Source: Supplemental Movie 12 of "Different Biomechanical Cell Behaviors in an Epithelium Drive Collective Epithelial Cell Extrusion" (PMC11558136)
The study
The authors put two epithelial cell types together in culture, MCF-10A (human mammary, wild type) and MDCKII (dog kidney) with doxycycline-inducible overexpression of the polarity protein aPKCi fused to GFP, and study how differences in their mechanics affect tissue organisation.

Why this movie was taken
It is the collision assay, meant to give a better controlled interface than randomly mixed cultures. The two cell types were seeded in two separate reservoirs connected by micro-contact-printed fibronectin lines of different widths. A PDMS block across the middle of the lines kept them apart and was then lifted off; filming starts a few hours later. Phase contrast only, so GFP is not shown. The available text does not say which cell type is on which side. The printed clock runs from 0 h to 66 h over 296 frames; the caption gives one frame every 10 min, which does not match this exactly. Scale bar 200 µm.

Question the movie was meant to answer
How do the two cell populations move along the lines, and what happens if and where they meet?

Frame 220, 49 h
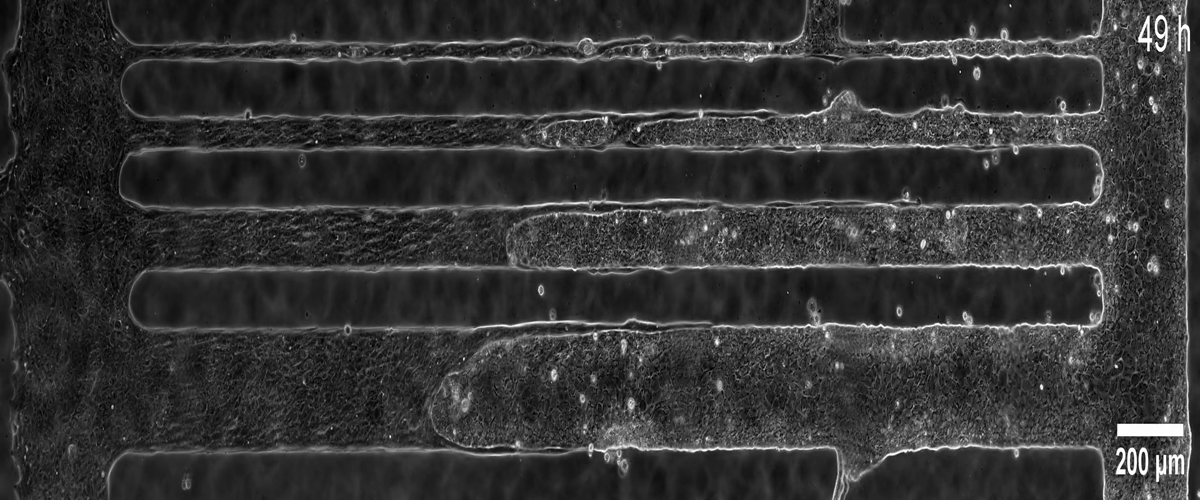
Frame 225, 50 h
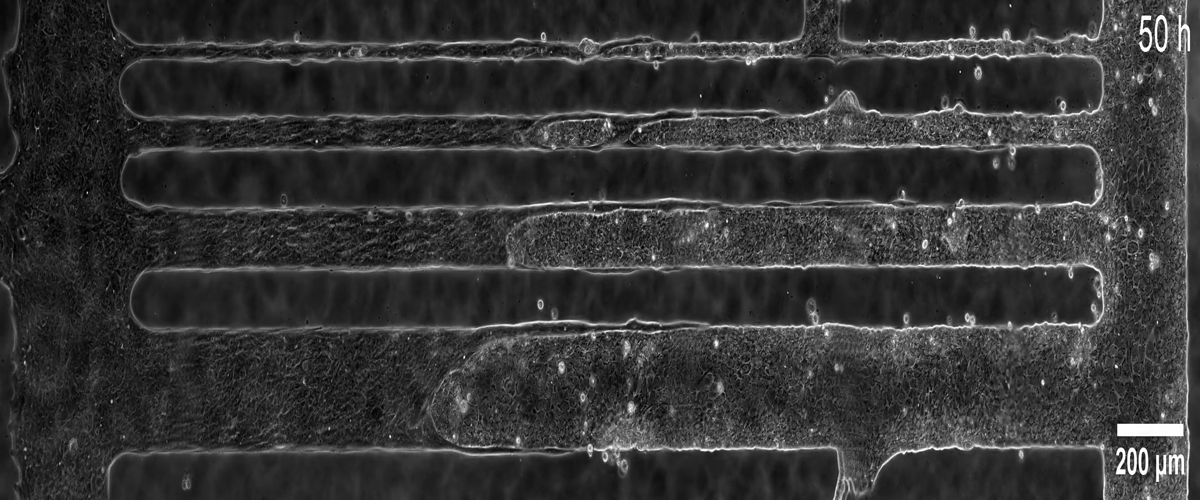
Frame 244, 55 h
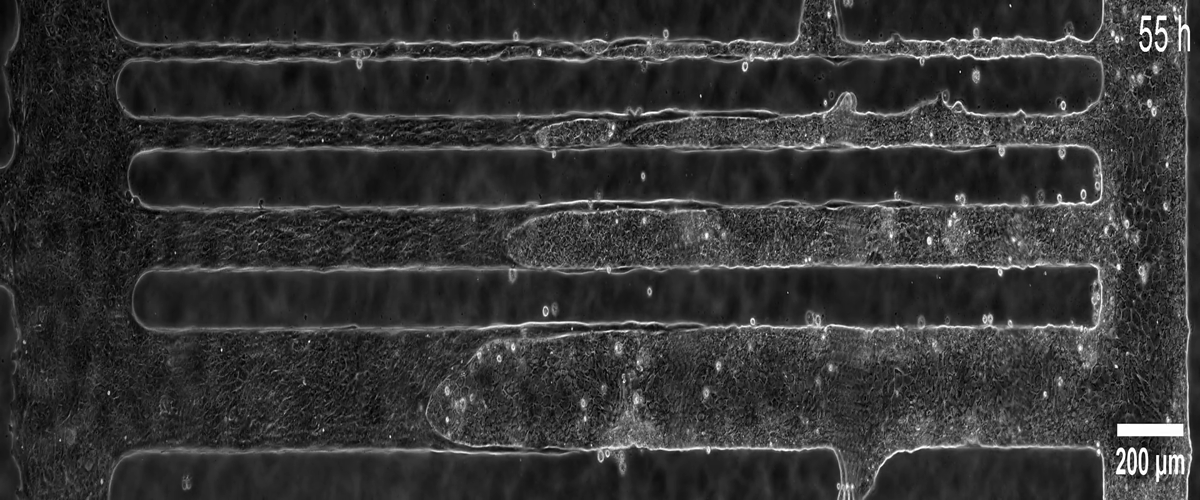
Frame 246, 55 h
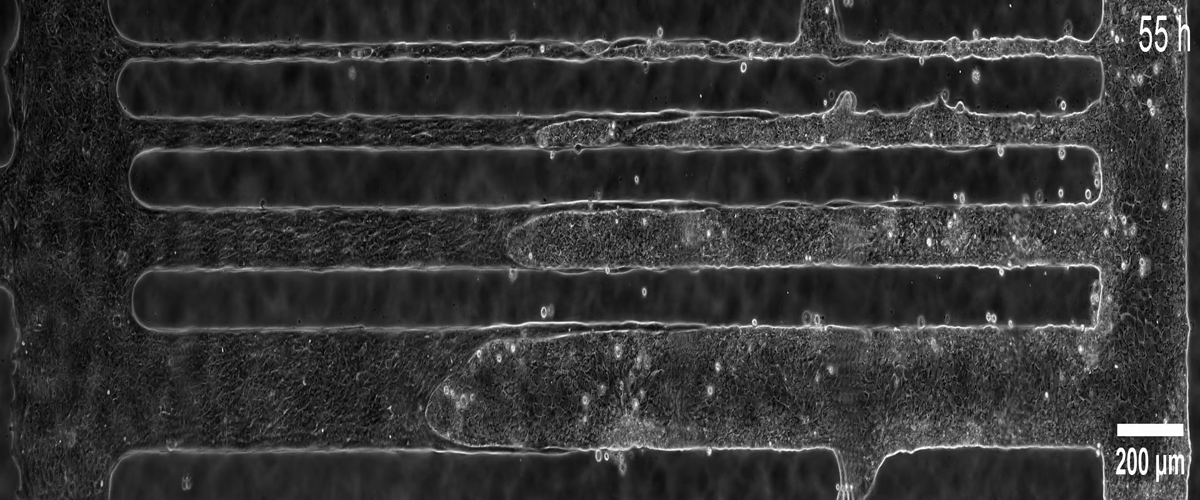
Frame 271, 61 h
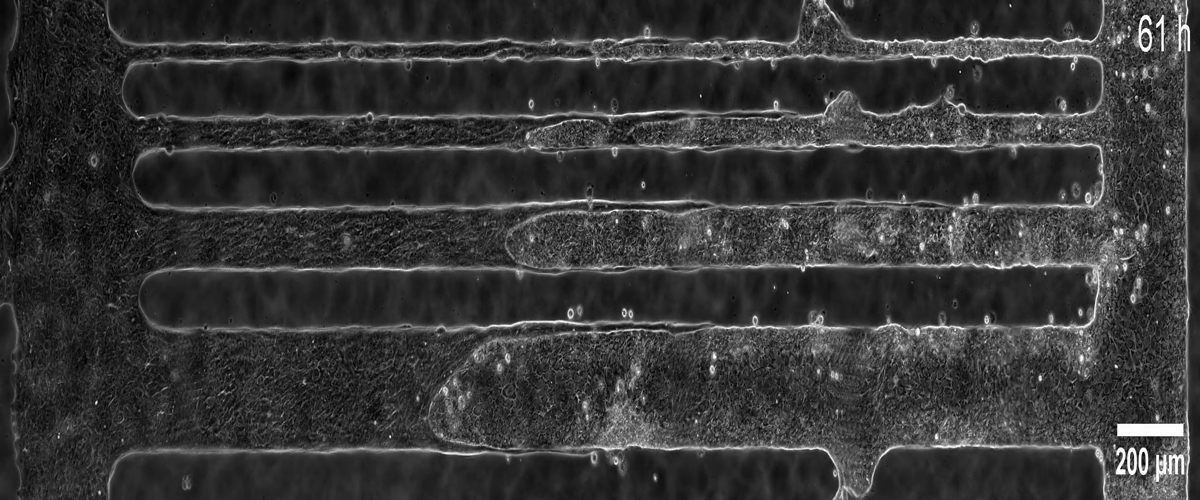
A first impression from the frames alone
The late web may be a detached cord recoiling, not a sheet spreading over bare surface. Frames: a thin cord runs out of view for about 30 h. At 47-49 h its base widens abruptly on one side, the web deepens, and later a blunt lower end comes into view and the base narrows. The notes read this as spreading followed by retraction. Inference: if the unseen far anchor let go near 48 h, tension would drop and the cord's cells would be drawn back into a shortening lobe. That would explain the sudden onset, the growth along the cord and the returning end as one event, like a liquid-like tissue thread retracting.

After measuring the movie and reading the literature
Late web spreads outward; cord stays in view
In the one event filmed, when a thin cord of kidney cells beside the printed line widened abruptly at about 47 h, cells moved out of the line while the cord's strands stayed in view, which argues against a snapped thread springing back, although the cord's far end cannot be seen.

What cannot be tested comes first: the far end of the cord lies outside the field, in the movie and in Fig. 4B, so an intact anchor at 50 h is inferred, not seen. This is one event in one movie.

Beside the widest line, on the MDCK-aPKCi side (side from Fig. 4B), tissue sends a cord across the unprinted gap and out of the field by about 16 h. It stays thin for some 30 h and then broadens at 47-50 h. The first reader asked whether a distant anchor had let go and the thread's cells were being drawn back.

The broadening is real. From frame 211 to 225, about 3 h, tissue area below the line rises from 901 to about 2006 px, on the right flank only, with static background shifting 0.1 px or less vertically.

Recoil predicts motion toward the line. The reverse is seen: at the cord's base 15 of 18 and then 17 of 18 points move outward, and inside the new web 12 of 12 do, mean 1.76 px per frame, while the lane elsewhere is still. The method recovers imposed shifts of both signs and the first cord's visible outgrowth. Recoil also predicts that the cord leaves. Its strands are at the bottom edge in 217 of 217 frames from 80 to 296, against 0 of 217 in an empty stretch. The "returning blunt end" is the rounded edge of the newly spread part, with older strands passing below it.

One measurement speaks for some loosening. Before the onset, in frames 196-210, the cord is bowed by up to about 9 um, with a blurred loop on its right side, and 8 of 18 base points drift slightly inward. A cell moving over the cord would look alike. During the widening the cord straightens again, the opposite of what release predicts. Full recoil therefore keeps about 6%, prior partial loosening about 15%.

The best account is outward spreading beside a cord still in view, at about 23 um/h if the vertical scale follows the nominal line width. Crowding, crawling and guidance by the cord are inferred; contraction of suspended edges is not excluded without actin or traction data. Late narrowing is genuine: 1 of 12 web points is outward in frames 284-296 and area is down 26% from frame 260. It may be partial retraction, many hours after the onset.

The paper neither mentions nor measures the cord. The nearest opened work, PMC4309897, already shows epithelia crossing unprinted gaps and late MDCK overgrowth. What remains is a single abrupt case, on a surface whose blocking is not described, for which ordinary pattern escape is enough.

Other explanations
A. Far anchor lets go near 48 h and the cord's cells recoil (finder): about 6%. For: sudden onset; bowing and a loop on the cord in f196-211; slight inward motion at 8 of 18 base points before onset. Against: 12 of 12 web points move outward, the cord straightens during the widening, strands at the edge in 217 of 217 frames.
A2. Partial loosening of the cord shortly before onset, which then lets the right flank spread: about 15%. For: the same bowing and loop. Against: a cell or loose flap moving over the cord would look the same; far end unseen.
B. Suspended edge pulled out by contraction of the cord, not crawling: about 25%. For: smooth concave right flank; the cord straightens as the front advances. Against: soft convex fan at f213-216. Needs actin or traction data.
C. Passive overgrowth of a dense lane alone: about 10%. For: dense lane; MDCK overgrow gaps in PMC4309897. Against: 3 h onset on one flank.
D. Late partial retraction or detachment of the right flank after about f284, separate from the onset: about 55%. For: in f284-296 1 of 12 web points outward, 5 inward beyond 2 sem, mean -0.26; area down 26%; residual stub. Against: f272-284 was outward (11 of 12), and strands remain.
E. Drift, focus or flash artefact: <2%.

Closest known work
Nearest opened: PMC4309897 (Vedula 2015, shares author Ladoux). Keratinocyte sheets cross printed non-adhesive gaps as suspended tissue pulled by contractile cables; MDCK do not close a 100 um gap after about 40 h and cover it only partly by overgrowth. It cites earlier keratinocyte bridges between lines. Same: epithelium invading unprinted area, late overgrowth of dense MDCK. Different: circular passivated gaps, no aPKCi overexpression, no advance beside an existing cord. Left as new: only that one cord widened on one side within about 3 h.
Not opened (titles and abstracts only): PMC12527913 and PMC4510701, edge shape and crawling versus purse-string; PMC10008632, contractile retraction of smooth muscle sheets, the kind of recoil proposed but not seen here.
PMC11558136 (source, opened): does not report it.

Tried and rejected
Recoil: tested by strand presence, cell motion and cord shape; the first two go against it, while shape is mixed (bowed before onset, straightening during it). My earlier wording that the cord showed no slack or buckling held only for f208-222 and was too broad. Automatic tracking of debris found nothing; by eye a bright spot on the cord's left edge goes from about y=490 at f252 to 469 at f272 (toward the line) and back to about 483 at f284. This counts weakly against a static cord late on, and identity of the spot is uncertain. Axial sliding in the strands could not be measured. Flash frames discarded. Upper cord width too noisy. Searches for retracting tissue cords and escape from fibronectin stripes gave no direct match.

